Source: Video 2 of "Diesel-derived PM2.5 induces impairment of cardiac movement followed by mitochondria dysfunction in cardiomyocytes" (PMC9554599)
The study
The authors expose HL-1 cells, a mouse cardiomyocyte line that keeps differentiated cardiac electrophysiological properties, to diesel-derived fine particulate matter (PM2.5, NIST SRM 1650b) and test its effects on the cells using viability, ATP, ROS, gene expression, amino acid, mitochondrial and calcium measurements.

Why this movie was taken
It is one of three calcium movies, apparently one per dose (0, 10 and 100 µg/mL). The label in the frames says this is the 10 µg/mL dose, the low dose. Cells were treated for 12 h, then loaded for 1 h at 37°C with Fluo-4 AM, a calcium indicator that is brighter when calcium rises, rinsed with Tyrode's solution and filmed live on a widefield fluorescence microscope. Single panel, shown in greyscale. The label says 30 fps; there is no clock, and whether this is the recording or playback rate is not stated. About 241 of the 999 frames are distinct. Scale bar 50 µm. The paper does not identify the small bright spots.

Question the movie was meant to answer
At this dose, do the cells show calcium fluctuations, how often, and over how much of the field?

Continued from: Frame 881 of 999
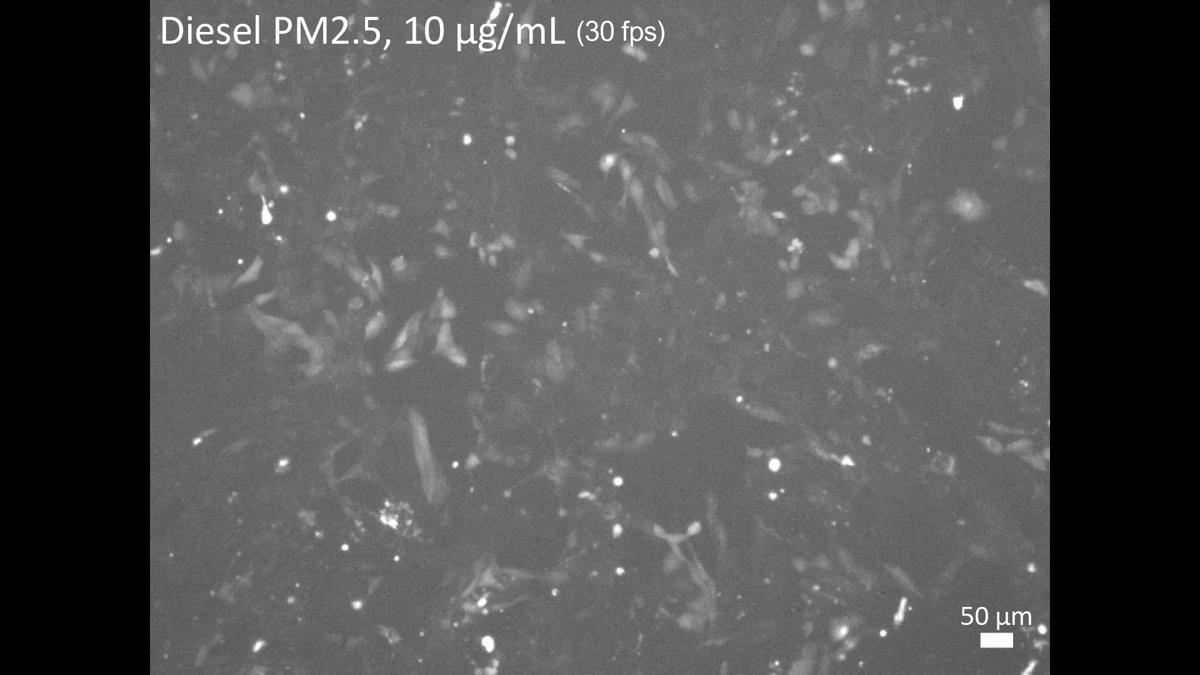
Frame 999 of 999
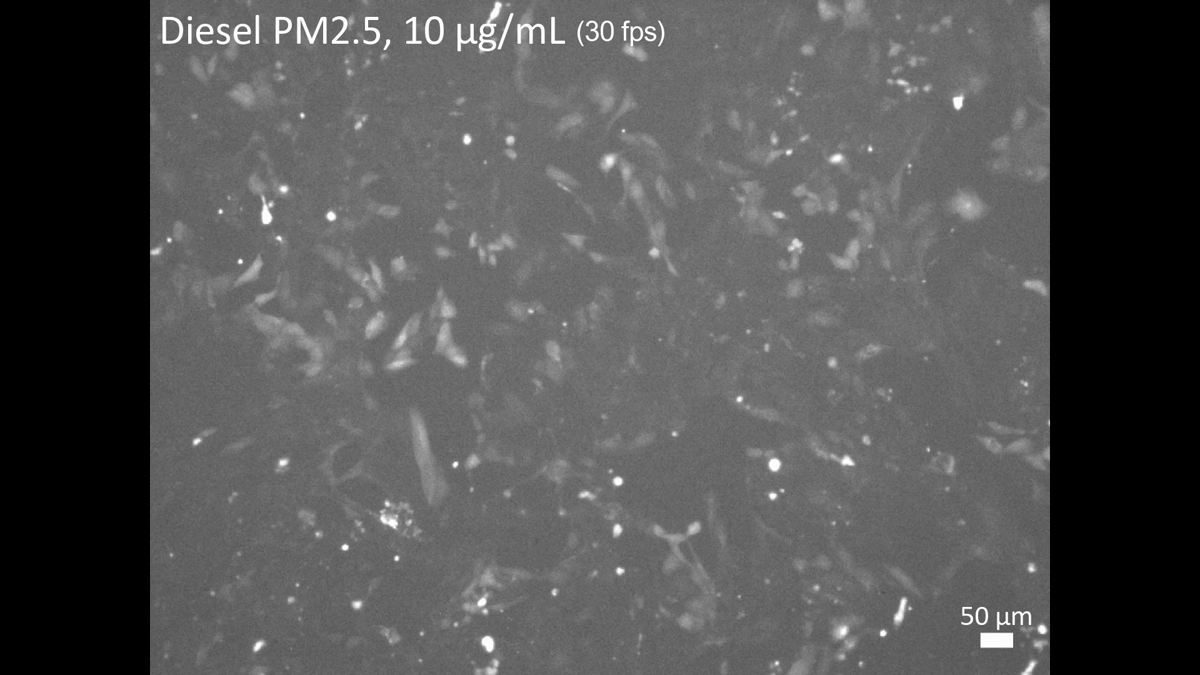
The left-hand HL-1 cells complete another calcium cycle with no sign of fatigue. The branched sheet is low through about 976, rises between 976 and 987, and is fading by 999, while the curved cell near the top peaks around 991. From the peak at 532 to this one near 990 is about ten cycles of 46 frames, roughly 40 per minute if playback is real time.

The elongated upper-middle cluster fires near 913 and 961–965 instead, 14 and then about 18 frames after the sheet's beats at 899 and 943, and is dim by 999. The near-synchrony seen around 857 has therefore broken down again. The cluster probably follows a second, slower pacemaker, near 52 frames per cycle over the whole movie, whose coupling to the left is too weak to hold it in step.

Cells at the upper right edge begin another transient at 999. One cell just right of the left-hand group climbs from about frame 920 and does not recover before the end, so sustained elevation does occur in single cells. Elsewhere, calcium cycling persists over much of the field without a rising baseline, but not in unison.

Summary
HL-1 cells cycle calcium. In such cells, depolarisation opens calcium channels, the sarcoplasmic reticulum releases more calcium, and SERCA and the sodium-calcium exchanger clear it; Fluo-4 reports the cytosolic part. After 12 h with low-dose particles, this cycle ran throughout the movie (999 frames, about 33 s if playback is real time).

The layer behaves as at least two rhythmic regions. The branched sheet on the left fired 22 times from frame 19 to 985, one beat per 46 frames. The curved cell near the top followed by about 4 frames. The upper-middle cluster fired 19 times, one beat per 52 frames on average, and centre, right and bottom cells kept similar, slower cycles (about 50–53). Its lag behind the sheet therefore grew from 8 frames at the first beat to 36 near frame 293, and the two flashed together near 347. They drifted apart again, stayed nearly in step from about 613 to 861, and separated once more, so the early left-to-right wave was partly coincidental timing. Each rise was faster than the decay. Resting signal in the beating regions fell slightly instead of climbing.

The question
Answered for this dose, with limits. Yes, the cells show repeated calcium fluctuations at 10 µg/mL: about 39 per minute on the left and 35 per minute elsewhere if 30 fps is real time. New images appear only about every 4 frames, so timing is good to about that; if the distinct images were instead recorded at 30 per second, the rates would be about four times higher. Rhythmic signal was detectable over about a quarter of the field area (about 11% with the left rhythm, 14% with the slower one), a minimum because empty gaps count and weak responders are missed.

In the untreated movie, about 30% of the area was rhythmic, mostly near 56 frames per cycle, with one small left-hand patch near 47. In the 100 µg/mL movie it was about 17%, confined to separate regions with different rates, while overall brightness rose. Separate rhythms are therefore not unique to treated cells, and the 10 µg/mL layer is not slower than the control. With one field per dose and different dye brightness, a dose effect cannot be established here.

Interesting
1. Some cells show a slow calcium rise instead of a beat. The brightest, at the right edge, climbs from about frame 130, peaks near 330 (display clipped), and falls below its starting level by about 550, keeping its place and outline. Bodies at the upper end of the curved cell and right of the upper-middle cluster do the same earlier, back down by about 165 and 190. A focus change is unlikely because neighbours stay steady. Similar slow rises occur in the untreated movie, so particles are not needed for them. They probably reflect store release or stress in non-beating cells (moderate confidence). Test with a ratiometric dye plus a viability marker.

2. The 46- and 52-frame rhythms suggest two weakly coupled pacemakers, and the near-synchrony around 613–861 hints at temporary entrainment (good confidence in the two rates, low in entrainment). Connexin-43 staining, voltage imaging and a gap-junction blocker at all doses would test this.

3. An oval cell above and right of the left-hand group fires only seven times, with transients lasting roughly 25–45 frames. It may respond to only some left-hand beats or have its own slow rhythm (low confidence on which). The long isolated spindle cell shows no rhythm above background; it could be uncoupled, non-excitable or heavily loaded with dye. Test with field stimulation, caffeine and cardiac marker staining afterwards.

